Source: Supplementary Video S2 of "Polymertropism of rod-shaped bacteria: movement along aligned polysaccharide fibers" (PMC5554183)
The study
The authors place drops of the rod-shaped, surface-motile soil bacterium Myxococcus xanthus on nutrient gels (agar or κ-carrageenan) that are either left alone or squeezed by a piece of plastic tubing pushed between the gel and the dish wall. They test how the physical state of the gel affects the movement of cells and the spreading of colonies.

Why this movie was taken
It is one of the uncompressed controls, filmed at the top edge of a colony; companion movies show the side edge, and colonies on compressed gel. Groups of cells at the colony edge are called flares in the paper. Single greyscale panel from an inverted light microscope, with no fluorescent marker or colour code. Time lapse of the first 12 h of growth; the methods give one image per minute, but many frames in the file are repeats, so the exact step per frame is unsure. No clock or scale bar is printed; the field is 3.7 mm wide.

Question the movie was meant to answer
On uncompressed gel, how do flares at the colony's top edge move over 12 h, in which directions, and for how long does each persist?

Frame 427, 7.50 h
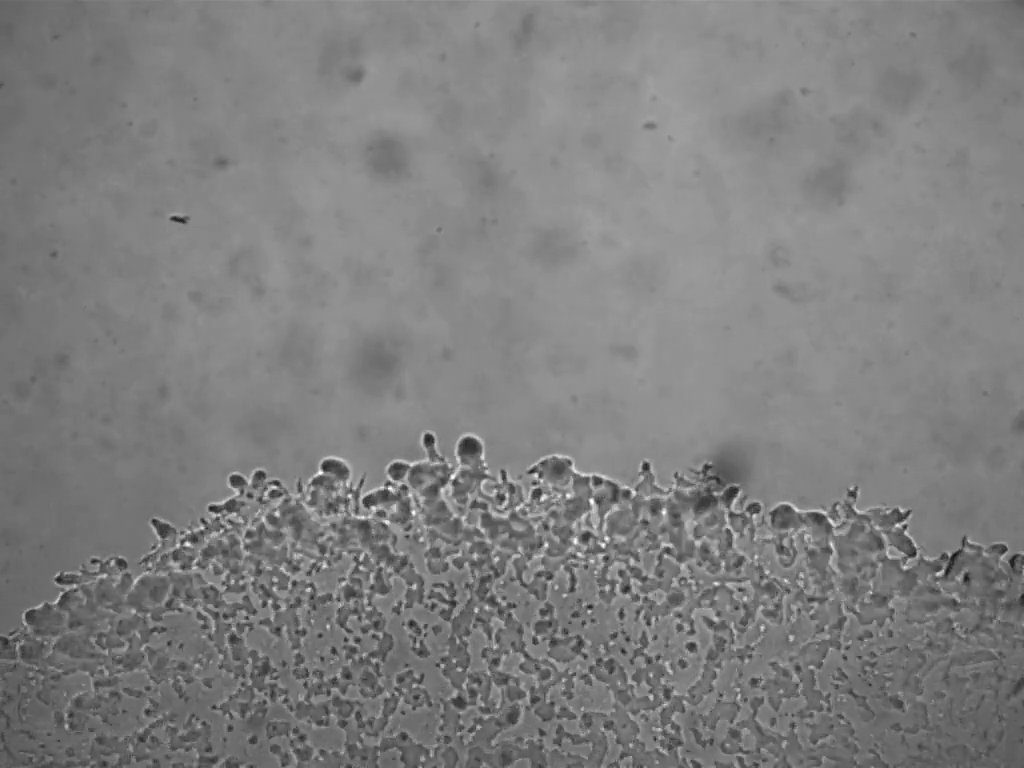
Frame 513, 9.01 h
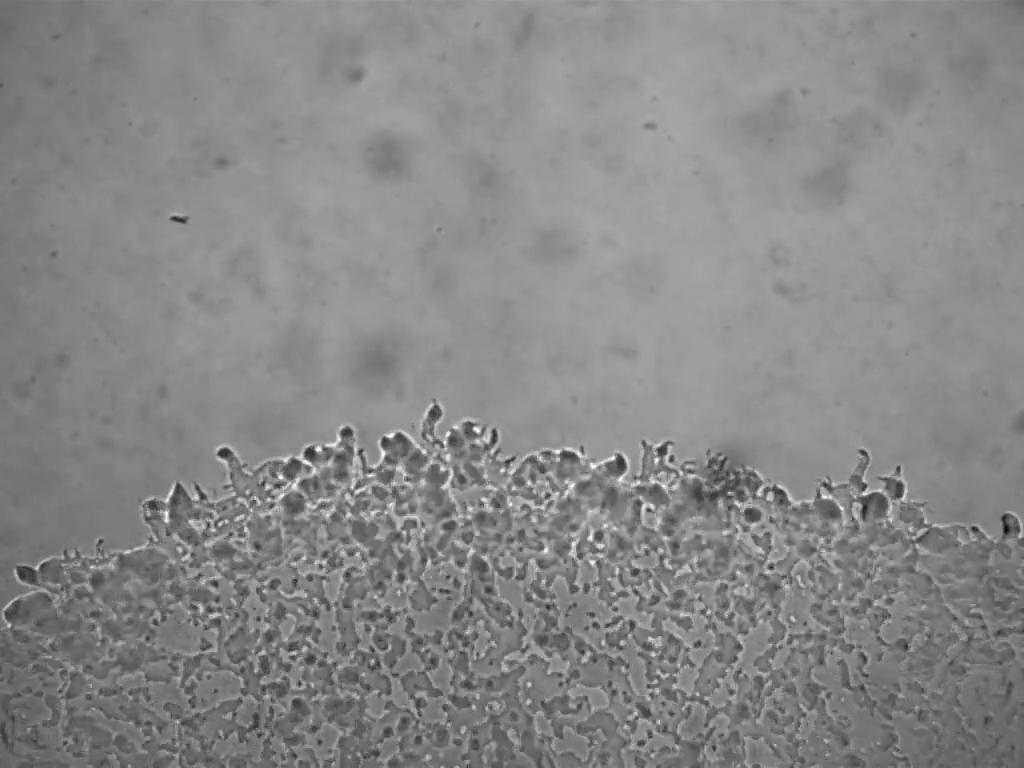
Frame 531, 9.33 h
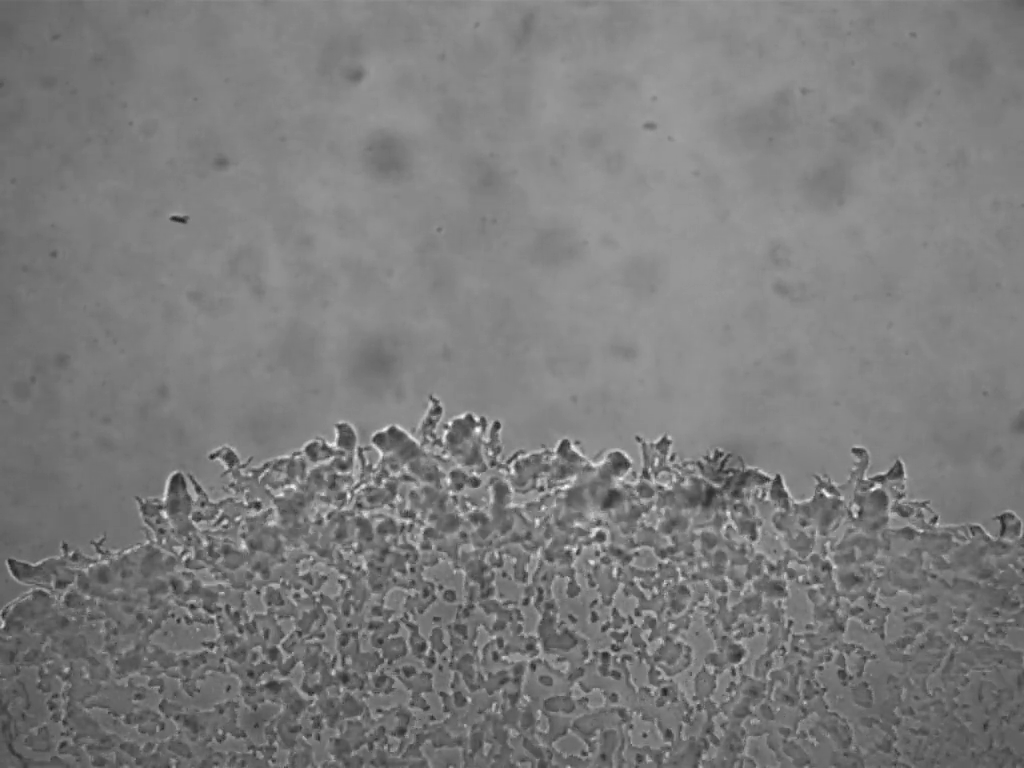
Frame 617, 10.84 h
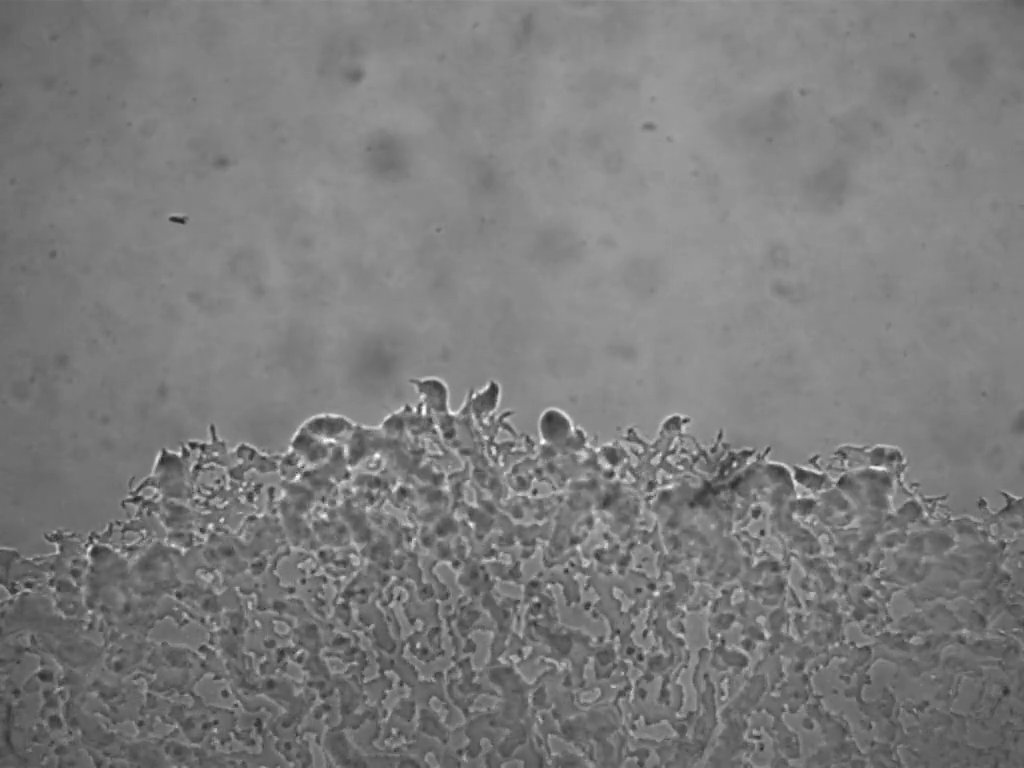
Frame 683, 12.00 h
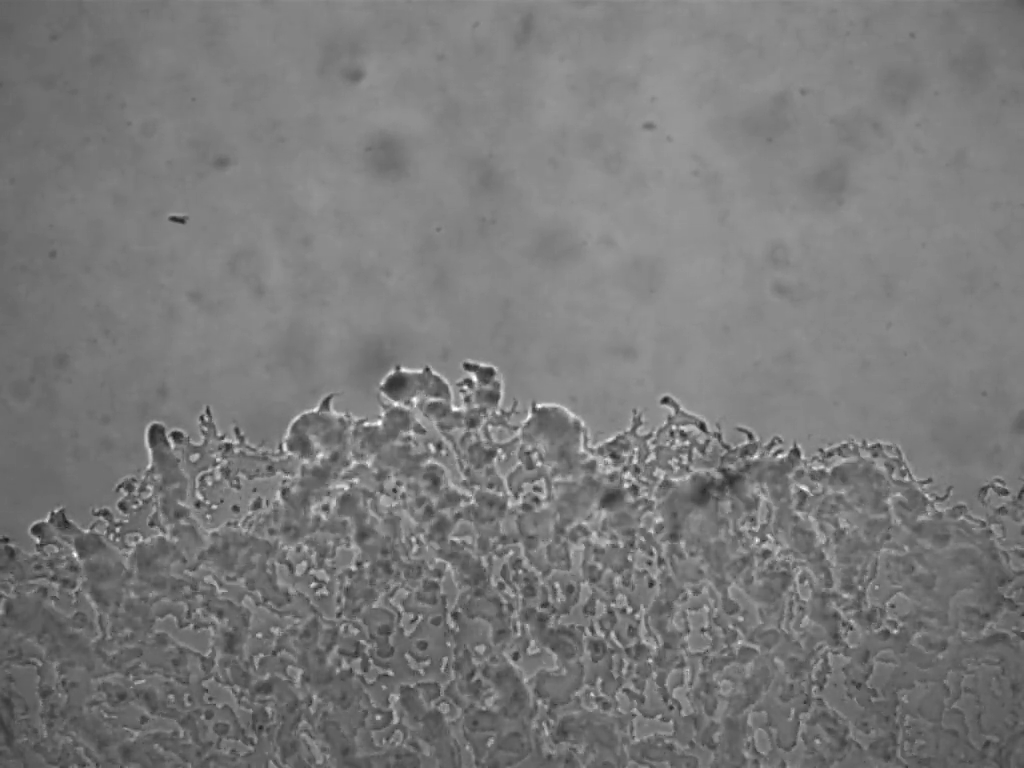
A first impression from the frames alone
Two ways of spreading coexist side by side: compact smooth heads and an open lacework of twigs. From about 9.3-9.7 h the frames show thin, branched strands enclosing bare pockets next to broad, smooth, dark heads. The lacework widens to 12 h, and its pockets stay open instead of filling as gaps between earlier flares did. The same population on the same gel therefore seems to occupy two states. Possible causes are different local cell density, exopolysaccharide or surface water; a shift from pilus-dominated group movement toward gliding files on slime trails; or reuse of trails. One branched patch lies near the overrun oval body, so a gel defect may favour it, but the near-flank lacework needs another explanation.

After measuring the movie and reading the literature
Smooth lobes and lacy strands share colony edge
The edge of a spreading bacterial colony carries thick-looking smooth lobes next to thin branched strands with gaps; this is real in both movies on unsqueezed gel and is already pictured in the paper's supplement, but its cause is untested.

What could not be tested comes first: no movie here measures thickness, wetness or cell density, and none uses motility mutants, so the cause is open.

The edge of this Myxococcus colony does carry two forms at once. I marked three patches of thin branching strands enclosing gaps beside four broad, dark, smooth heads in frames 531-683. Both are resolved in the same frames and debris moves less than a pixel. Median strand width is 14-16 um in lace and 22 um at the head crest, near the resolution limit. S1, the only other uncompressed movie, repeats it. Neither compressed movie shows it at full-field scale, but that is one colony edge each.

Two parts of the observation fail. Similar twigs with gaps are present by 7.7-8.1 h, before the stated onset. Gaps in general do not start to stay open late: 0.7% of 1727 early-born gaps and 1.0% of 1154 late-born gaps lasted at least 42 min. Individual late patches do remain lacy to the end.

My reading is that heads are thick and lace thin parts of one spreading layer. Seen for it: stepped haloed edges, sheet then terrace then head, mostly in S1, dark heads, and two places where one form turns into the other. Against it: grey levels did not separate gel, sheet and terrace, one followed head never changed, and speeds overlap. From 531 to 683 lace advanced 31-39 um/h and heads 39-97; from 461 to 683 the ranges were 35-48 and 46-77, in hand-chosen segments. I therefore hold it at about 55%. A change of motility engine, surface water and exopolysaccharide stay possible; the oval body cannot explain the near-flank patch more than 1 mm away.

Long-lived islands are clearest in S1, where 82 of 4505 tracks lasted an hour or more. This movie has 10 of 5512, and compressed S4 has 70 of 9901, so no link with uncompressed gel holds.

The text I read describes flare direction and merging, not these forms. Supplementary Fig. S1A, B and E nevertheless picture smooth lobes beside branched meshes on uncompressed gel. The nearest other opened papers treat smooth versus flared edges on different surfaces, protrusions and mutant edges on gels, and holes and layers in monolayers. The coexistence is real, already pictured, and of modest interest; height measurement and motility mutants would settle its cause.

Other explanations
1. Change from pilus-driven groups to gliding files on slime trails (one of the reader's causes): about 15%. The needed test, motility mutants in time lapse, is not available. For: PMC11752065 reports a very smooth edge for A-S+ on 5 kPa gel. Against: strands look 14-16 um wide, wider than single-cell files, though blur inflates this; both forms can arise in one place within about an hour (2 examples).
2. Surface water, capillarity or exopolysaccharide differences: about 20%, possibly together with thickness. For: haloed rounded islands in S1. Against: nothing measured.
3. Local gel defect at the oval body: about 5% as the general cause; plausible for the twigs radiating at x~690-760, but the near-flank patch is more than 1 mm away. S1 also has faint blurred spots and dark objects, whose link to its lace was not tested.
4. Focal plane or halo: about 5% for coexistence. Both forms are resolved in the same frame, and Supplementary Fig. S1A,B shows both by two microscopes. Halo does inflate the number and brightness of pockets.
5. Hole opening at alignment defects (PMC11754464): cell orientation is not resolved, so untestable; not given a separate share.

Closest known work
Nearest: PMC5554183 (source, opened), Supplementary Fig. S1A,B,E pictures the same coexistence. Left as new: only timing, rough widths and speeds, and the long-lived enclosed islands in S1.
PMC8570273 (passages opened): wild-type flares on 1.0 and 1.5% agar, mostly smooth edges on 0.4% agar and prey. Same: edge form varies. Differs: on different surfaces, not side by side in the passages read.
PMC11752065 (passages opened): protrusions on stiffer gels; A-S+ very smooth edge on 5 kPa. Differs: not two forms within one wild-type edge.
PMC11754464 (passages opened): layers form at +1/2 and holes at -1/2 alignment defects in M. xanthus monolayers. Same: sheet, holes, layers. Differs: cell-scale, non-growing monolayer.
PMC2230681, PMC4928896, PMC10495355: seen in search only, not opened; leads.

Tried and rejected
Whole-strip persistence: rises late in S3 too. Bright fraction near the edge: flat (0.33-0.36), halo-dominated. Pixels bright in all late frames: also picks background blotches. Gap tracking: finds S1 islands, but halo fragments dominate and S4 exceeds this movie, so my earlier idea that enclaves need uncompressed gel is dropped. Grey level to tell gel, sheet and terrace apart: failed. Speed as a separator: ranges overlap over 461-683. A combined script gave no output and was rerun in parts.

